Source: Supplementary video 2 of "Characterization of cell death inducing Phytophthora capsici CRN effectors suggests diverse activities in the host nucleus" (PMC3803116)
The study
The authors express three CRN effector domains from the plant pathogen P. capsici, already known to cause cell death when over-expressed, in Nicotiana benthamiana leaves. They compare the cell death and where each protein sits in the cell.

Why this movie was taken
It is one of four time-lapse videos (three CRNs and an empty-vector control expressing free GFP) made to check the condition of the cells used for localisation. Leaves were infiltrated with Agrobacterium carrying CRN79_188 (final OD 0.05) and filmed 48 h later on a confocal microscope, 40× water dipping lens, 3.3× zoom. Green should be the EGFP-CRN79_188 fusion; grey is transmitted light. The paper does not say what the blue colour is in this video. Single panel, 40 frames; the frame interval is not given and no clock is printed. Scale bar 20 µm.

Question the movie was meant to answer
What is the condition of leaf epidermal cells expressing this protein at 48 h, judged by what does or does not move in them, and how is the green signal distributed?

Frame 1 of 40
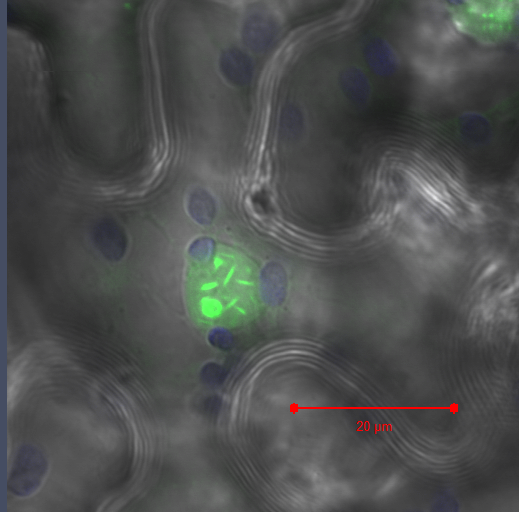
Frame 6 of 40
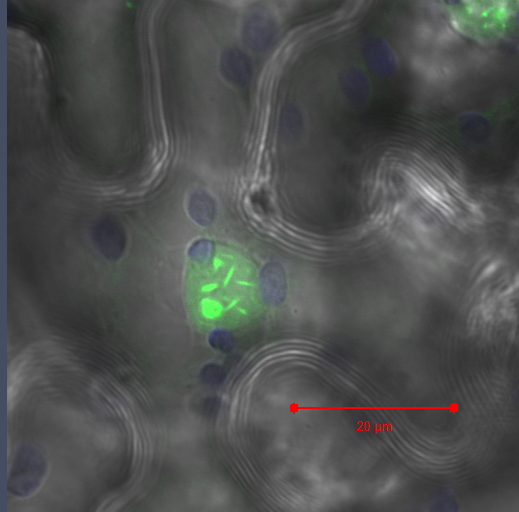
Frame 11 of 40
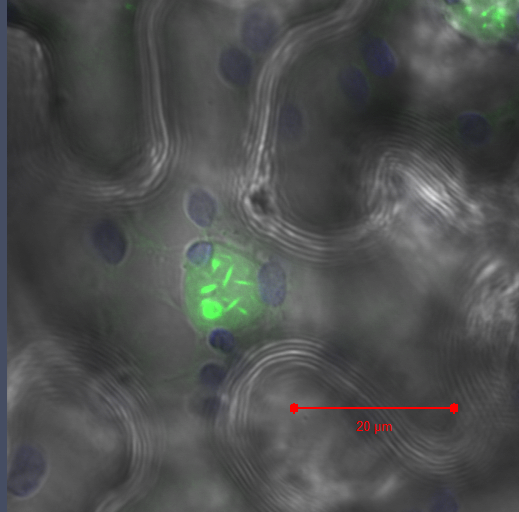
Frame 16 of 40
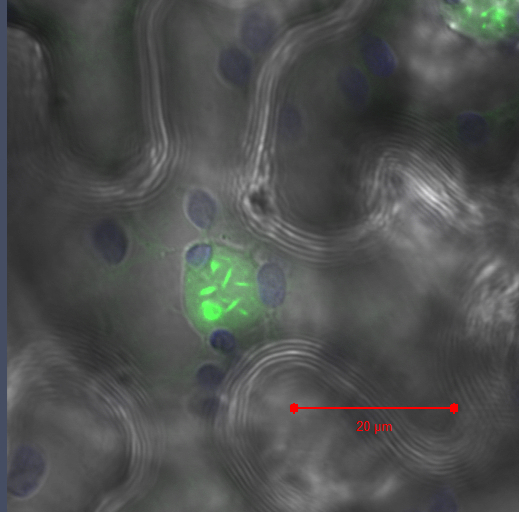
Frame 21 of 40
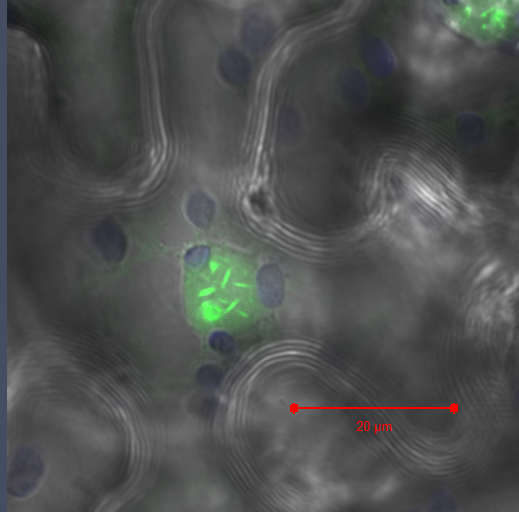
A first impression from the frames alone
The round body dims and loses definition while thin rods in the same nucleus stay sharp. Seen: the body starts solid and very bright, shows a dim centre around frames 14-23, and is a diffuse patch by frames 36-40. Most rods keep their brightness and outline, which argues against simple bleaching. The notes blamed focus. However, a body about 3 µm wide, if similarly deep, should tolerate a small focal shift better than rods only a fraction of a micrometre thick. Inference: the fusion may be leaving the body, or a cavity may be enlarging in it (plant nucleoli can contain cavities). Against this, a thin rod emerges beside the body, one far rod weakens, and the round body in the second nucleus brightens. Tilt, rotation of the nucleus, or a section reaching the edge of the body therefore remain possible.

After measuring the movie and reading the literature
Bright nuclear blob dims by leaving focus
A bright round blob of a pathogen protein in a plant nucleus seems to fade while some nearby rods stay sharp, but other rods fade or appear and the blob in the one neighbouring nucleus does the reverse, so the nuclei are most likely shifting or tilting through the thin focal slice.

What could not be tested comes first: the movie has no z-stack, clock or nucleolar marker, so depth and the body's identity are unknown. The fading is seen; its cause is inferred.

In this Nicotiana benthamiana cell the CRN79_188 fusion fills the nucleus faintly and concentrates in short rods and one round body about 2.7 µm across. The first reader suggested that protein leaves the body, or a cavity grows in it, because the rods stay sharp.

The body does fade. Its bright area falls from 378 to 171 pixels and its edge gradient from 26.8 to 11.4, with early loss hidden by saturation.

The rods do not form a steady reference. Of seven other structures traced, three hold their peaks, three fade strongly and one brightens; a further thin rod emerges beside the body. The nucleus is showing different content with time.

The body is lost first on its left side (my first draft gave the wrong side). In transmitted light, which is not optically sectioned, the dark disc at the body's place does not vanish. Followed over time, its contrast goes from -9.6 to -13.3, stronger than at all 102 control positions, while it slides about 1 µm right relative to the rods. A tilting nucleus would do this. At a fixed position the contrast weakens, and a plastid's shade may contribute, so this is support and not proof.

The one other nucleus in view shows the reverse: its body brightens from 41 to 83 as the main one falls from 106 to 54, and backwards it looks alike. It is cut by the frame edge. The main nuclear section shrinks 12%, and walls and nucleus drift by different amounts. The nucleoplasm gains nothing, falling from 53 to 46.

Against this reading, two nearby rods keep their peaks, rod spacing gives no clear tilt, and the dim spot, present from frame 1, looks wider by frames 19-25. A slice crossing a fixed off-centre cavity would explain the last point, but I did not test it. I put optical sectioning at about 88%.

The three other movies carry other constructs, so repetition is not testable. All six source figures were viewed: Figure 6A has an undiscussed rounded patch, and none follows it in time. The nearest earlier paper, PMC3607596, already reports CRN79_188 in nuclear bodies and around the nucleolus. What is left as new is only an apparent fading that is most likely an imaging effect.

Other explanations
1. Fusion protein leaving the body, about 5%. For: progressive loss of area and sharpness, nearby rods hold. Against: no nucleoplasm gain (a small release could be missed), transmitted-light disc persists and shifts, 3 of 7 rods or bodies also fade, the second body gains.
2. A cavity enlarging, about 4%. For: a real dim spot, looking wider by f19-25; plant nucleoli have cavities (PMC4209244). Against: it is there at f1; most loss is on the left, away from the spot on the right; the end state is a soft hump without a rim. A slice moving through a fixed off-centre cavity would also make it look wider.
3. Photobleaching as main cause, about 2%. For: whole-frame green falls from 2.18 to 1.81. Against: fat rod and lower rod gain, second nucleus gains 37% in mean green.
4. Saturation or scaling alone, about 1%. It hides early loss rather than creating it.

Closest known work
Nearest: PMC3607596 (opened at passages; its figures not viewed). The same group reports CRN79_188 mainly in unknown nuclear bodies and also around the nucleolus, with a fibrillarin marker. Same: CRN79_188 bodies in N. benthamiana nuclei. Differs: nothing about change over time.
PMC3803116 (source, opened): filaments and a rounded patch in Fig. 6A, static.
PMC4209244 (opened at passages): plant nucleoli often have vacuoles or cavities. It would make the dim spot ordinary if the body is nucleolar, which is untested here.
Other searches showed no title or opening about a CRN body emptying. Left as new: only the apparent fading, which is most likely optical.

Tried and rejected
Bleaching by rod-by-rod traces: not the main cause. Cavity growth by radial profile and by direction: not favoured, but the spot does look wider mid-movie. Release into nucleoplasm: no gain. Repeated frames: none. Peak brightness as measure: rejected, saturated. Directional radius in a check used a registration that included the body; redone on two rods only, which corrected the side of loss to the left. Rod spacing as tilt measure: inconclusive. Brightest-pixel tracking in the second nucleus jumps to another spot before f17; replaced by a fixed region, which does not correct for drift. Frame 1 of the second nucleus also shows doubled spots, a possible scan artefact.
Could not be run: z-stack, fibrillarin co-label, separate photobleaching.

